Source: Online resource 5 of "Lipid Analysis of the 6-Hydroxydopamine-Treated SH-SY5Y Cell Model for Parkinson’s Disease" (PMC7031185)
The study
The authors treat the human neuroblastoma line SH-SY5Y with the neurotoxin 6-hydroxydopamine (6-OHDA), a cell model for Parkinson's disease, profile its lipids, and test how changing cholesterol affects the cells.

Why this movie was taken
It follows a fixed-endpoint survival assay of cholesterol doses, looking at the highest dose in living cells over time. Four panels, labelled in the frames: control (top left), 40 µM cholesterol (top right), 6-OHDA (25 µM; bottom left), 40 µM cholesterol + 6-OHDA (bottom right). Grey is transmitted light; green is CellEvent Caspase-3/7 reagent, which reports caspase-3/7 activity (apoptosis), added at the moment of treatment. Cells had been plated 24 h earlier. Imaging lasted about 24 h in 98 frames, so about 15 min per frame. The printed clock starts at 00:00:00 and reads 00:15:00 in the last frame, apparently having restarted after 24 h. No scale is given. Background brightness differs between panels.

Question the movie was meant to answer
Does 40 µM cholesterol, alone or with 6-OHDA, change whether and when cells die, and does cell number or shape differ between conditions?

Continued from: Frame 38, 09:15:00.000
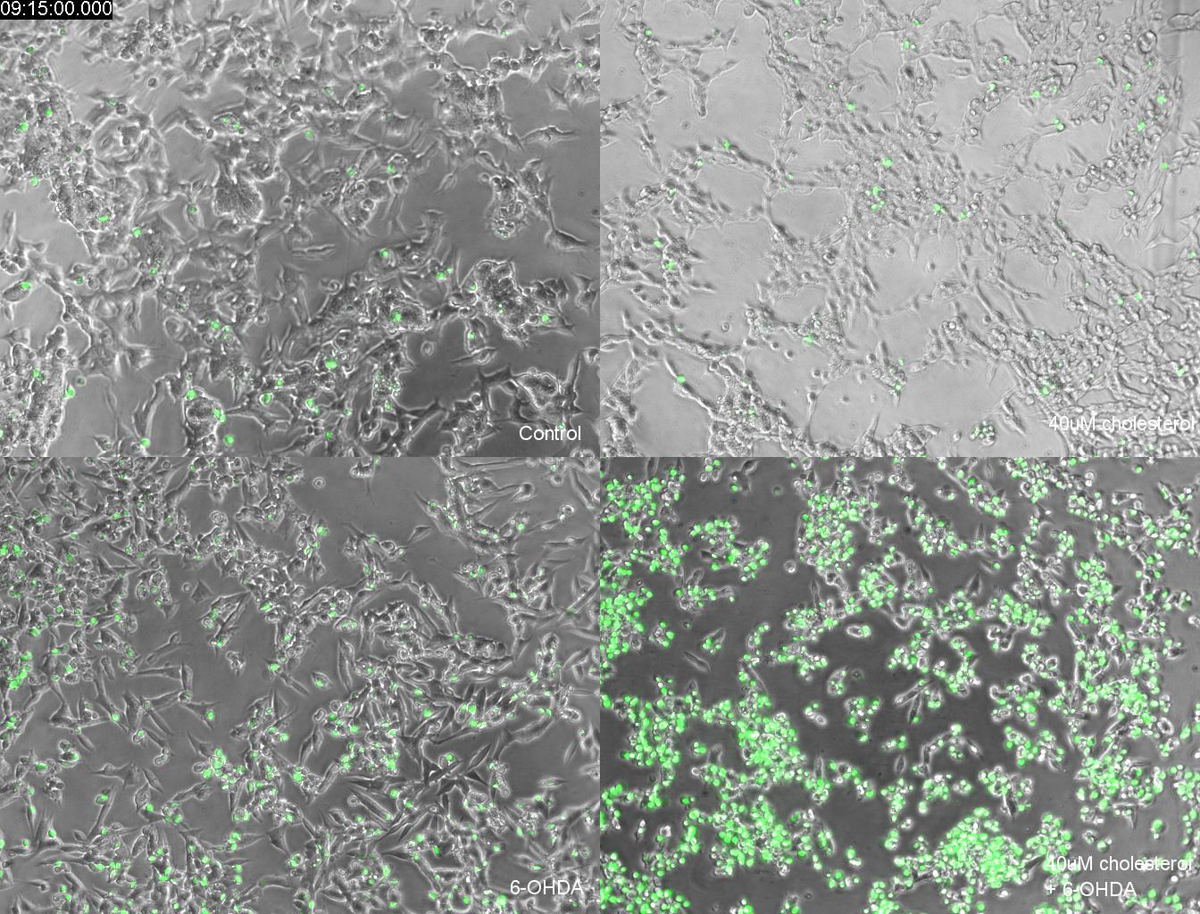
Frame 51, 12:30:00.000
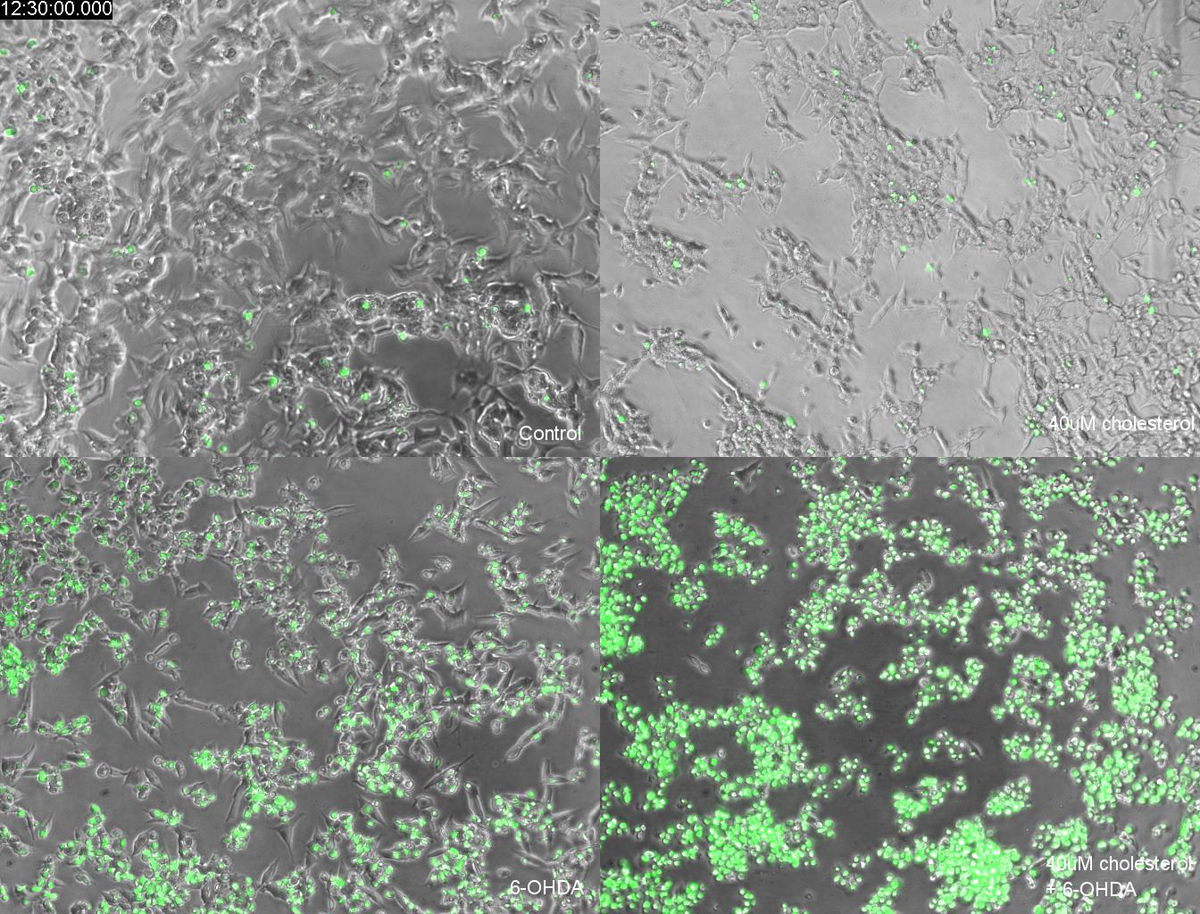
6-OHDA-only cells carry their apoptotic wave through much of the population. Caspase-3/7-positive nuclei roughly double again, from about 240 to about 450, climbing steadily rather than starting anew, and spread beyond the dense clusters as many spindle-shaped cells shorten, round up and gather into beaded clumps. The combined population reached half its eventual number of positives at about 7.25–7.5 h; the toxin-only cells pass theirs at about 9.5 h, some two hours later. Cholesterol therefore seems to advance and intensify toxin-induced death rather than create it, consistent with a lowered mitochondrial threshold, although the denser start of the combined population could contribute.

The cholesterol plus 6-OHDA population is approaching exhaustion. Its last chains round up by about 11 h, most clumped cells carry signal, and later change is small because few negative cells remain. A few elongated, negative cells still persist in the gaps.

Cholesterol-only cells pull into separate strands and islands as connecting bridges give way and gaps merge. Caspase-positive cells do not increase, so this is probably contraction and cell–cell adhesion, not apoptosis. Control cells remain attached, with only scattered positives.

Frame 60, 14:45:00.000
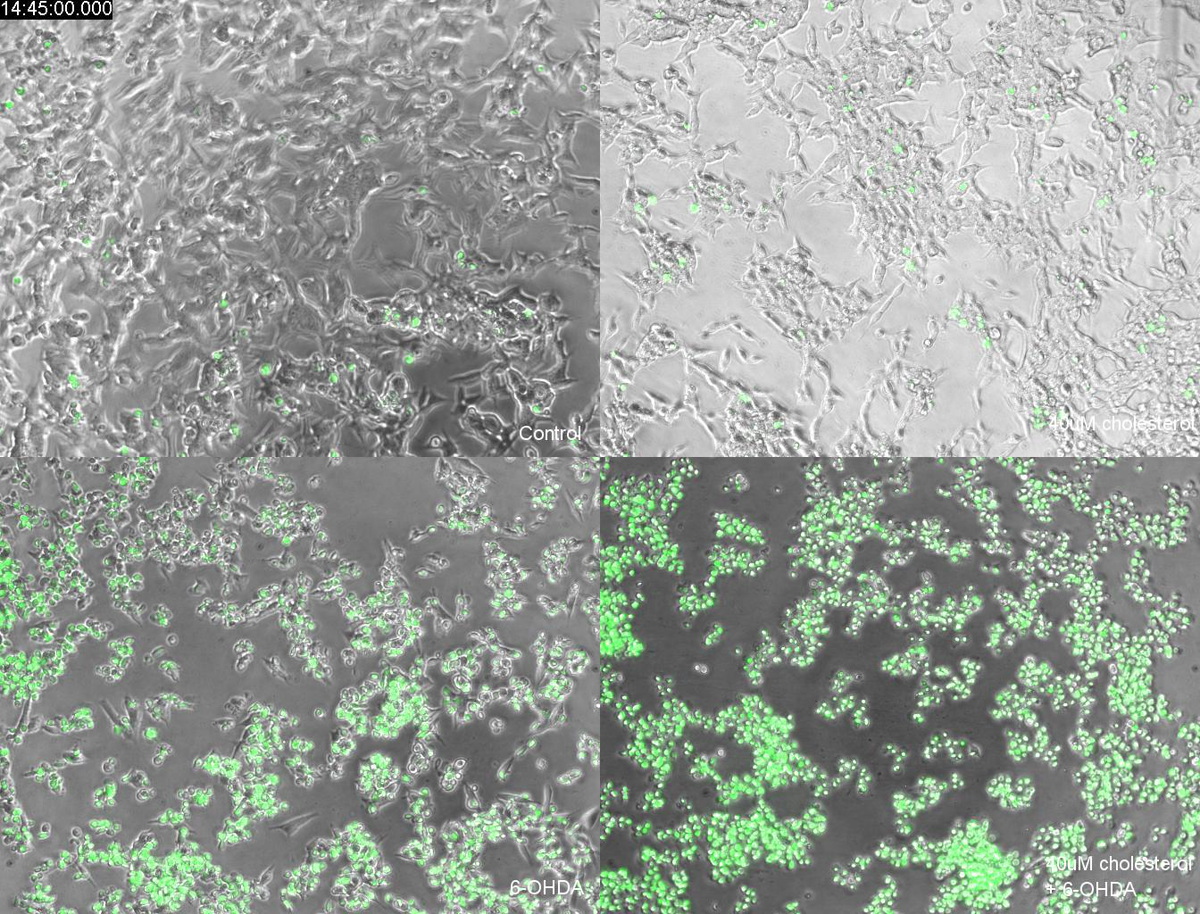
The toxin is now reaching the last holdouts among the cholesterol plus 6-OHDA cells. Several elongated, negative cells left in the gaps withdraw their processes and round up between about 13 and 14.5 h, one shrinking to a small ball where it stood. I had suggested lower uptake or better antioxidant defence; these cells were probably delayed rather than protected. At least some round up before showing clear caspase-3/7 signal, as neighbours did earlier. Elsewhere recruitment has essentially ended: positive clumps stay in place, almost no new nuclei light up, and from about 14 h their signal starts to weaken.

6-OHDA-only cells approach the end of their wave: positives still increase within clumps but only to about 500, many remaining spindle cells shorten and join beaded groups, and few stay spread. Their approach toward the combined state further supports cholesterol accelerating a death the toxin can cause alone, although more of their rounded cells remain negative.

Cholesterol-only cells extend processes and move into gaps, so their separation into islands was partly reversible. Control cells likewise encroach on their gaps. Control gains no positives and cholesterol-only at most a few, in existing knots, while brighter illumination accentuates cholesterol-only outlines.

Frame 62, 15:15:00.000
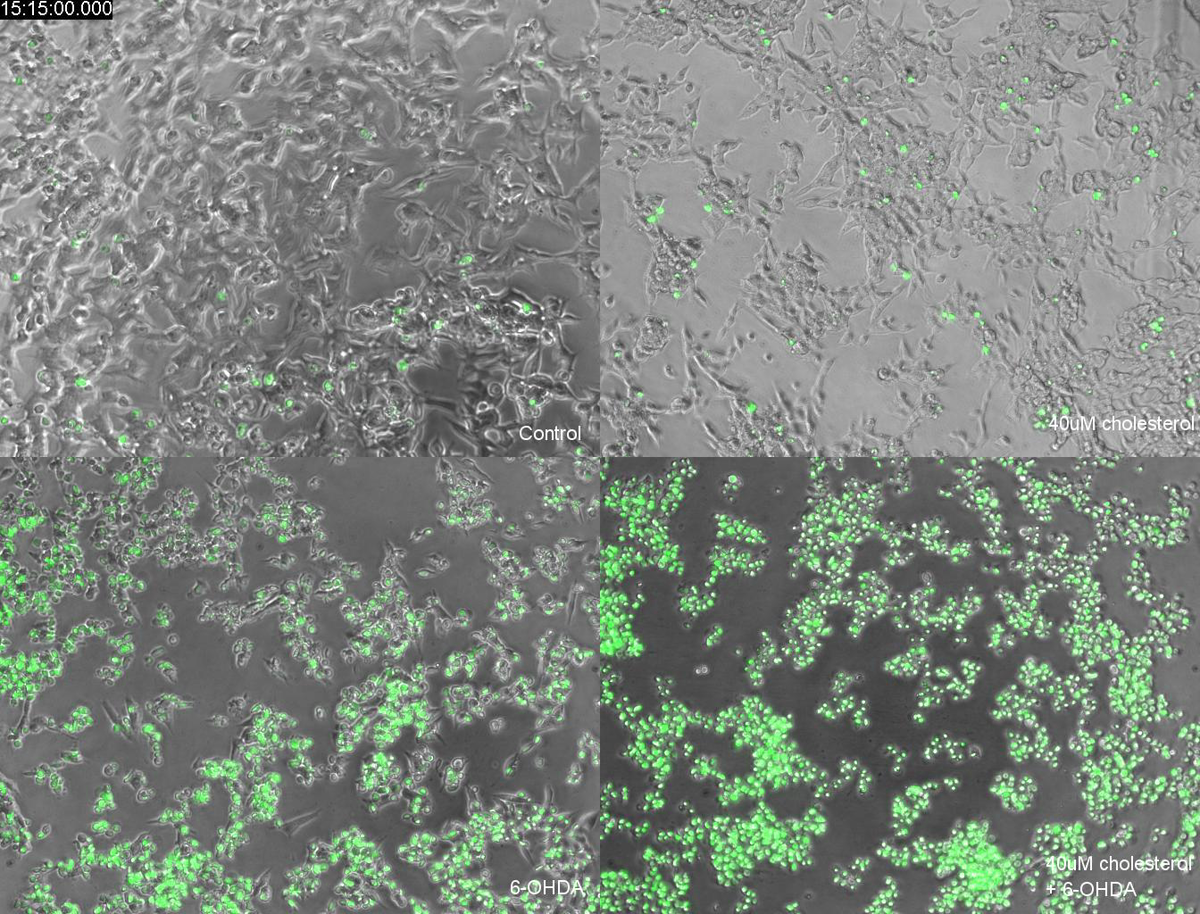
The treated and untreated populations stay on their separate courses, with no new phase in this half hour. Cholesterol plus 6-OHDA cells remain on their plateau: rounded, mostly caspase-3/7-positive clumps hold their positions. One small isolated group near the edge of a clump gains clearer signal, which fits the last delayed cells finishing execution. Its neighbours' slightly stronger signal may be only focus or contrast.

6-OHDA-only cells keep their mixed state, with strongly positive clumps beside paler rounded cells and a few spindle-shaped survivors. Any gain in positives is small, so their wave is gradual rather than synchronous, probably because cells reach mitochondrial failure at different times.

Cholesterol-only cells are still motile: one compact clump loosens and cells shift within the gaps, indicating working actin and adhesions after 15 hours. Their positives look more vivid because the background darkened, while their number does not clearly rise. Control cells likewise stay attached, with scattered positives.

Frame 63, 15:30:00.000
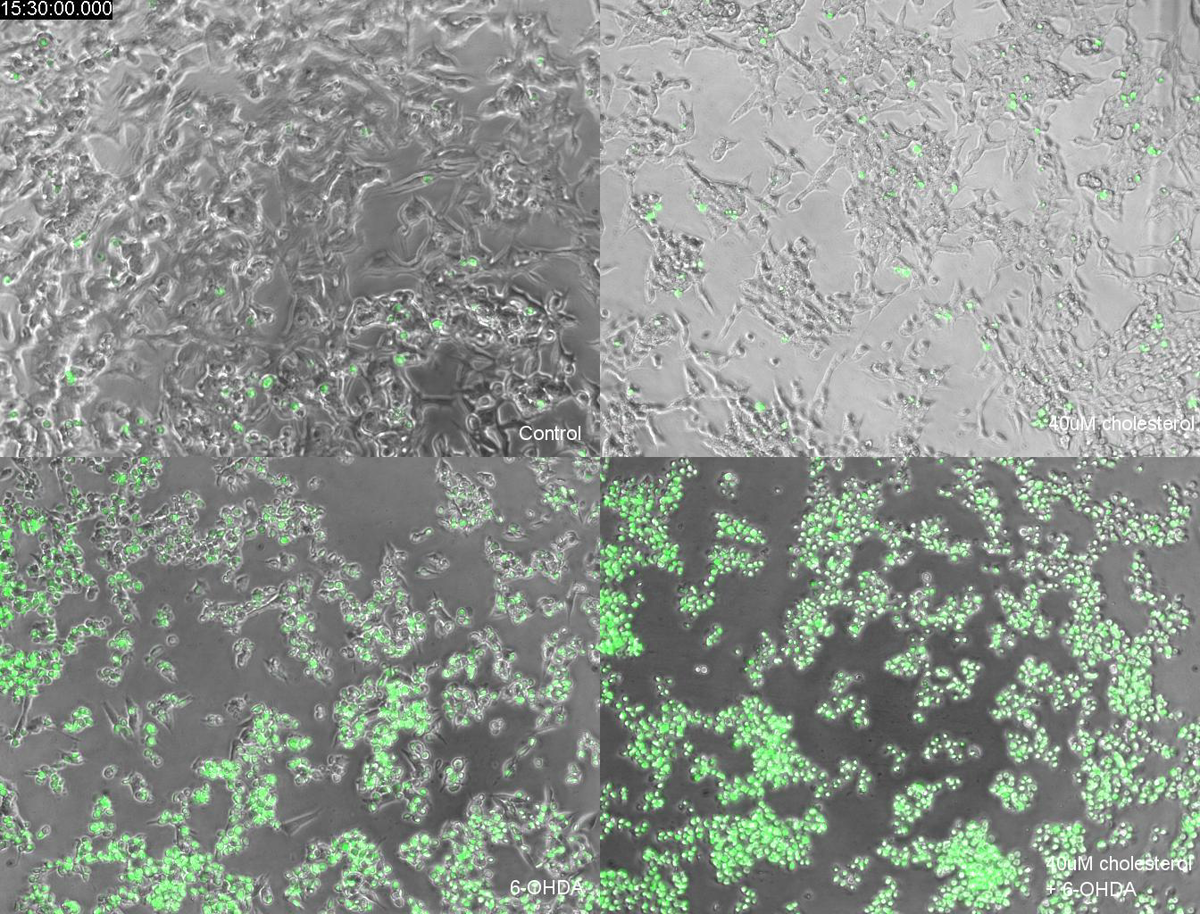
Cholesterol-only cells keep remodelling their network, while the other three populations barely change in these 15 minutes. Along the open gap between islands, angular cells with short processes now sit beside caspase-3/7-positive cells where the substrate looked nearly bare. A curled cell group in a neighbouring gap gives way to straighter, elongated cells. So much rearrangement this quickly points to crawling and protrusion, probably driven by actin and adhesion turnover, rather than growth. A focus change may also make thin cells easier to see.

Most cholesterol-only positives are the same cells as before, a few slightly displaced. Their paler signal coincides with a brighter background, so it does not indicate falling caspase activity. Living cells thus remain motile beside dying ones, with no sign of death spreading to neighbours.

Cholesterol plus 6-OHDA cells stay on their plateau, and 6-OHDA-only cells remain mixed, with a few spindle-shaped survivors and no clear new recruitment. Control cells stay attached with scattered positives.

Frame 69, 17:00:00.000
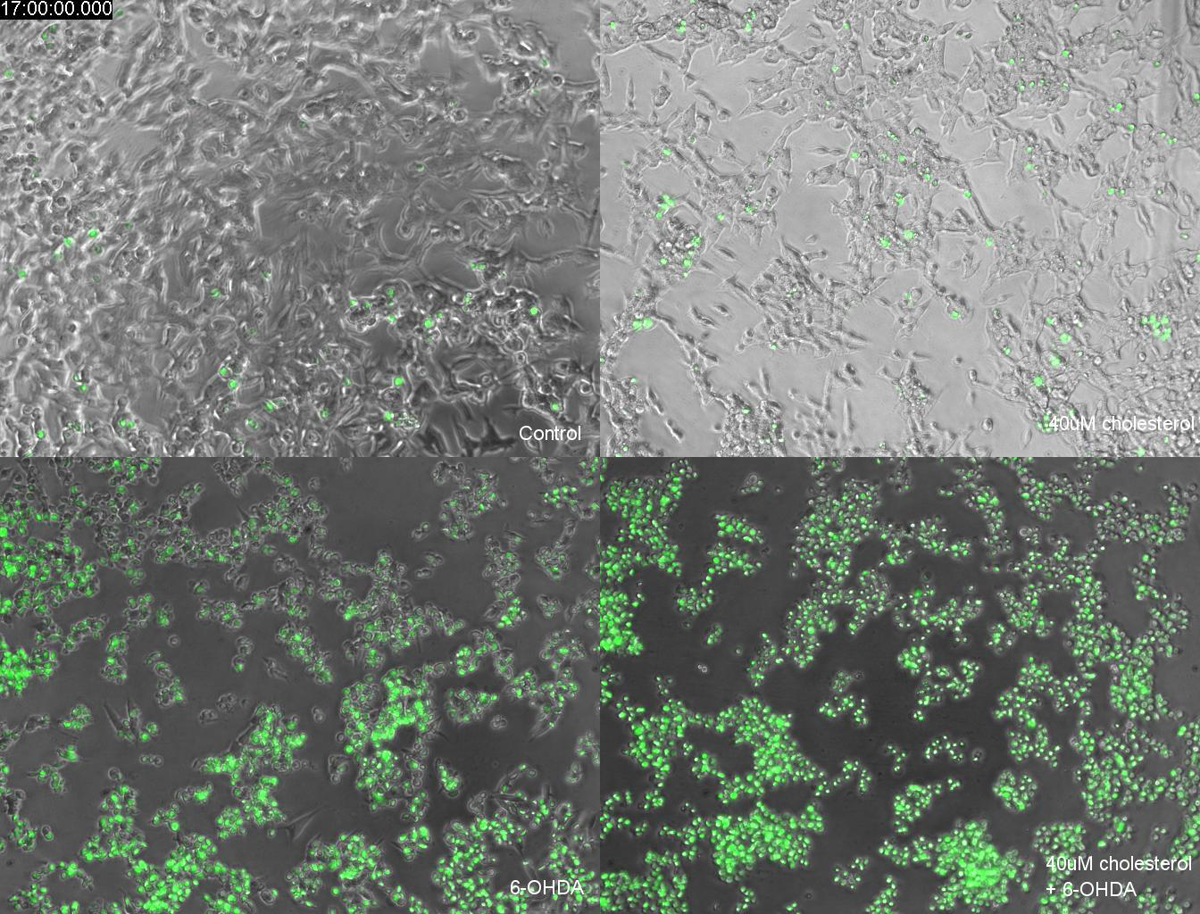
6-OHDA-only cells bring their slow, staggered apoptosis close to completion, while untreated cells use the same 90 minutes to spread. In the toxin-only clumps, a few more rounded cells gain caspase-3/7 signal, and some small angular cells in the gaps shorten or round up. A few spindle-shaped cells keep their processes throughout, so some adhesion and cytoskeletal support survives 17 hours of exposure. The sharper, more vivid nuclei arrive abruptly with a darker background, also in the combined treatment, so they do not show a burst of caspase activation or nuclear condensation.

Underneath that flicker, cholesterol plus 6-OHDA cells are losing signal steadily: their clumps stay in place and no new nuclei light up, yet the total is by now about a third below its 12 h peak. One late-dying group that lit up around 15.25 h pales again by 17 h while older positive neighbours still glow. Dead cells becoming leaky could explain this; bleaching may add to it.

Control cells progressively cover much of their large central gap with flat, elongated bodies, probably through actin-driven crawling, though division could contribute. Cholesterol-only cells loosen a compact island into a more open mesh and send cells into neighbouring gaps. Their positives gather in small groups and are creeping up, but remain a small minority, so most cells stay motile and adherent.

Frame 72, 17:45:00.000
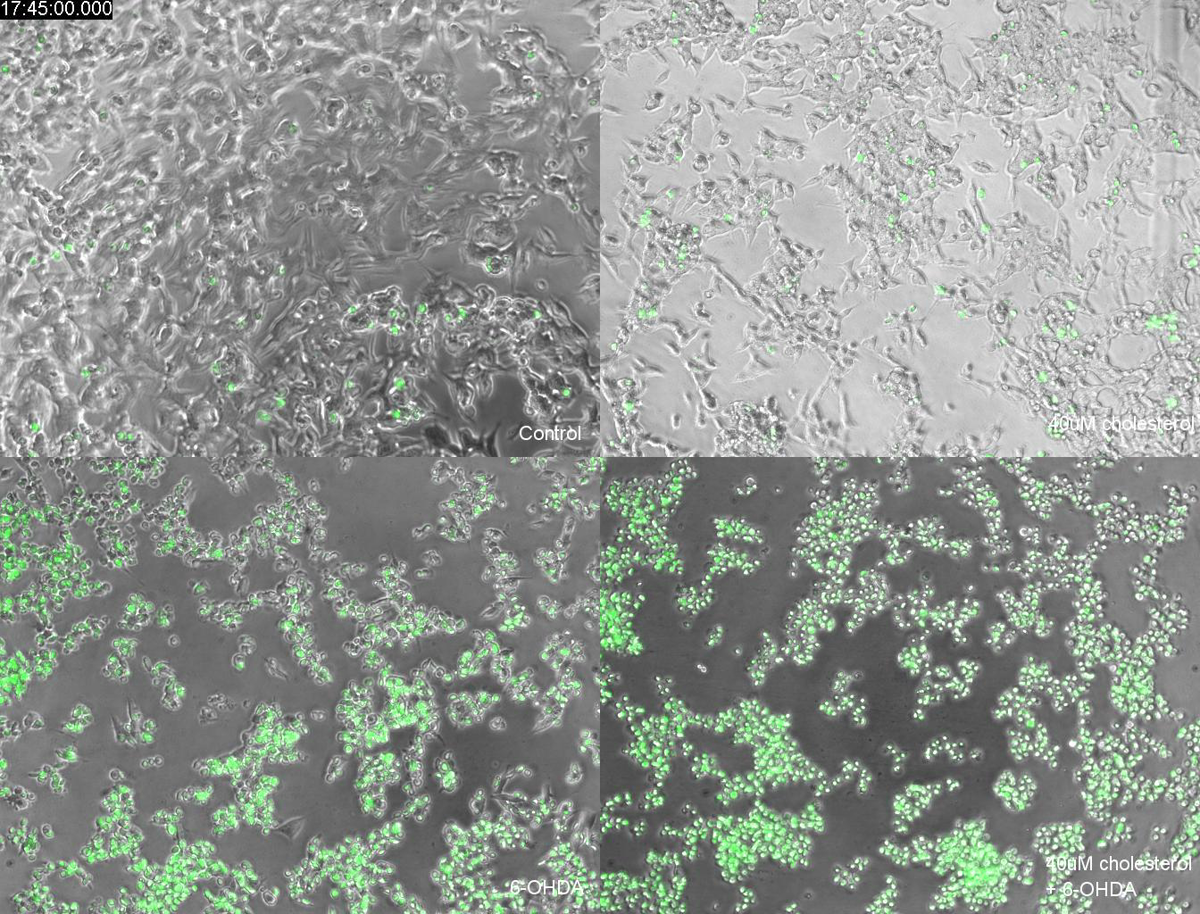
The populations stay on their separate courses: cells without toxin keep reorganizing, while the toxin-treated ones hardly move. Some control cells along their open gap draw into small compact knots, while elongated neighbours stay spread around them, so covering the gap is not one-way. Cholesterol-only cells regroup too: strands shift, and cells gather around a rounded opening near one dense island. Such give-and-take probably reflects actin-driven crawling balanced against cell–cell adhesion. Their caspase-3/7-positive cells show no wave in this interval, only the slow accumulation in knots, which could be ordinary turnover in dense groups or mild late cholesterol stress.

In 6-OHDA-only cells, most clumps hold their outlines, but a long-process survivor beside one clump becomes shorter, consistent with slow loss of cytoskeletal support. A few spread cells remain, and any new recruitment to apoptosis is slight. Cholesterol plus 6-OHDA cells stay anchored as rounded clumps without new positives. Both toxin-treated populations look paler as the background brightens, but in the combined one this only adds to a fade already under way, which probably reflects dye loss or bleaching in dead cells rather than recovery.

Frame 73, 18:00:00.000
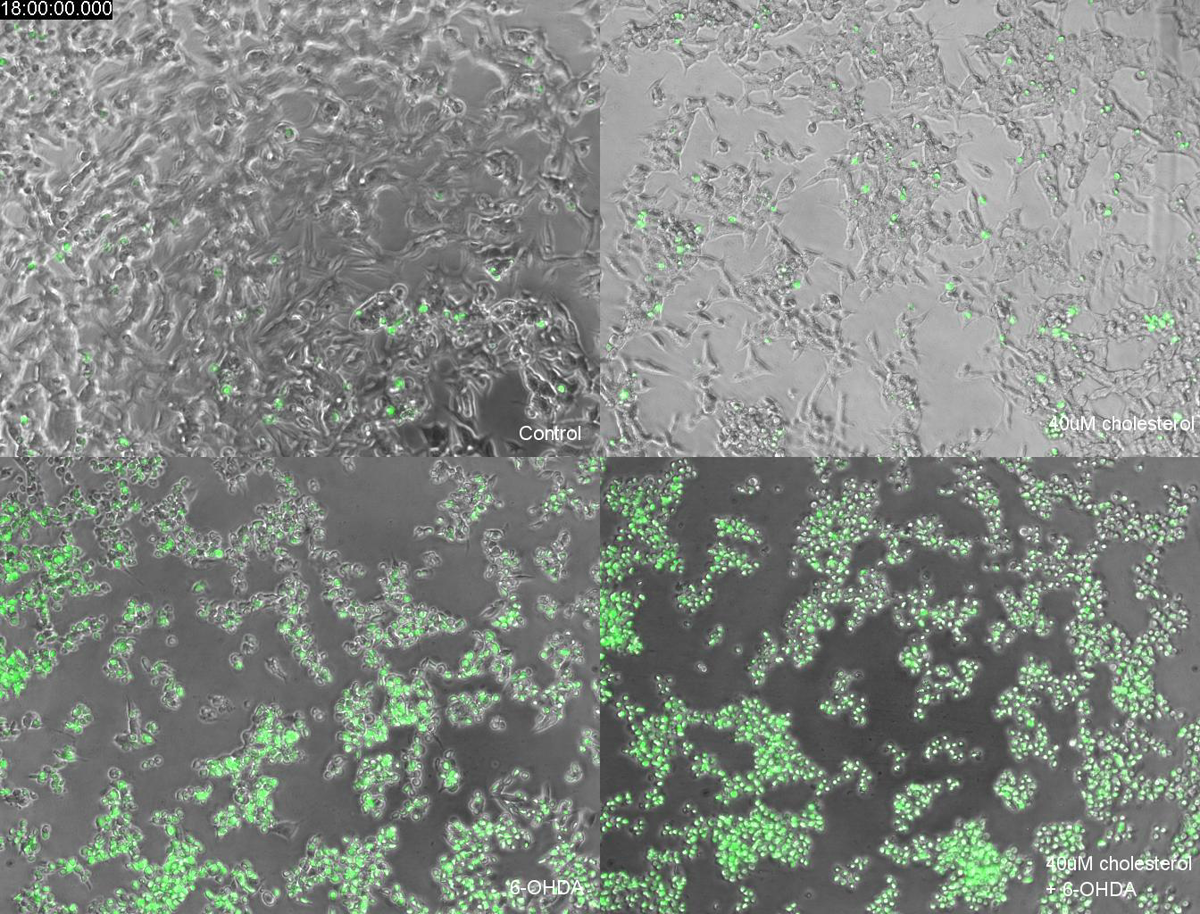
Cholesterol-only cells are still actively remodelling their network. The rounded opening noted beside a dense island has lost its outline within 15 minutes: cells that curved around it are now drawn out into straighter strands and elongated bodies. In the neighbouring gap, a small spiky group has narrowed into a more elongated one. Such quick reversal suggests the ring was a passing arrangement, probably held by balanced cell–cell tension and reshaped by actin-driven crawling. Most caspase-3/7-positive cells can be matched to earlier ones, some slightly displaced as if carried by living neighbours, and their number does not clearly rise in this step. At 18 hours, cholesterol alone still leaves most cells motile.

Control cells also shift around their gaps and stay spread, though softer edges limit finer reading.

Toxin-treated cells barely move. A few 6-OHDA-only cells keep pointed processes between anchored clumps, without clear new recruitment to apoptosis. Cholesterol plus 6-OHDA clumps stay rounded and gain no positives; their more vivid look against a darker background does not reverse their gradual loss of signal.

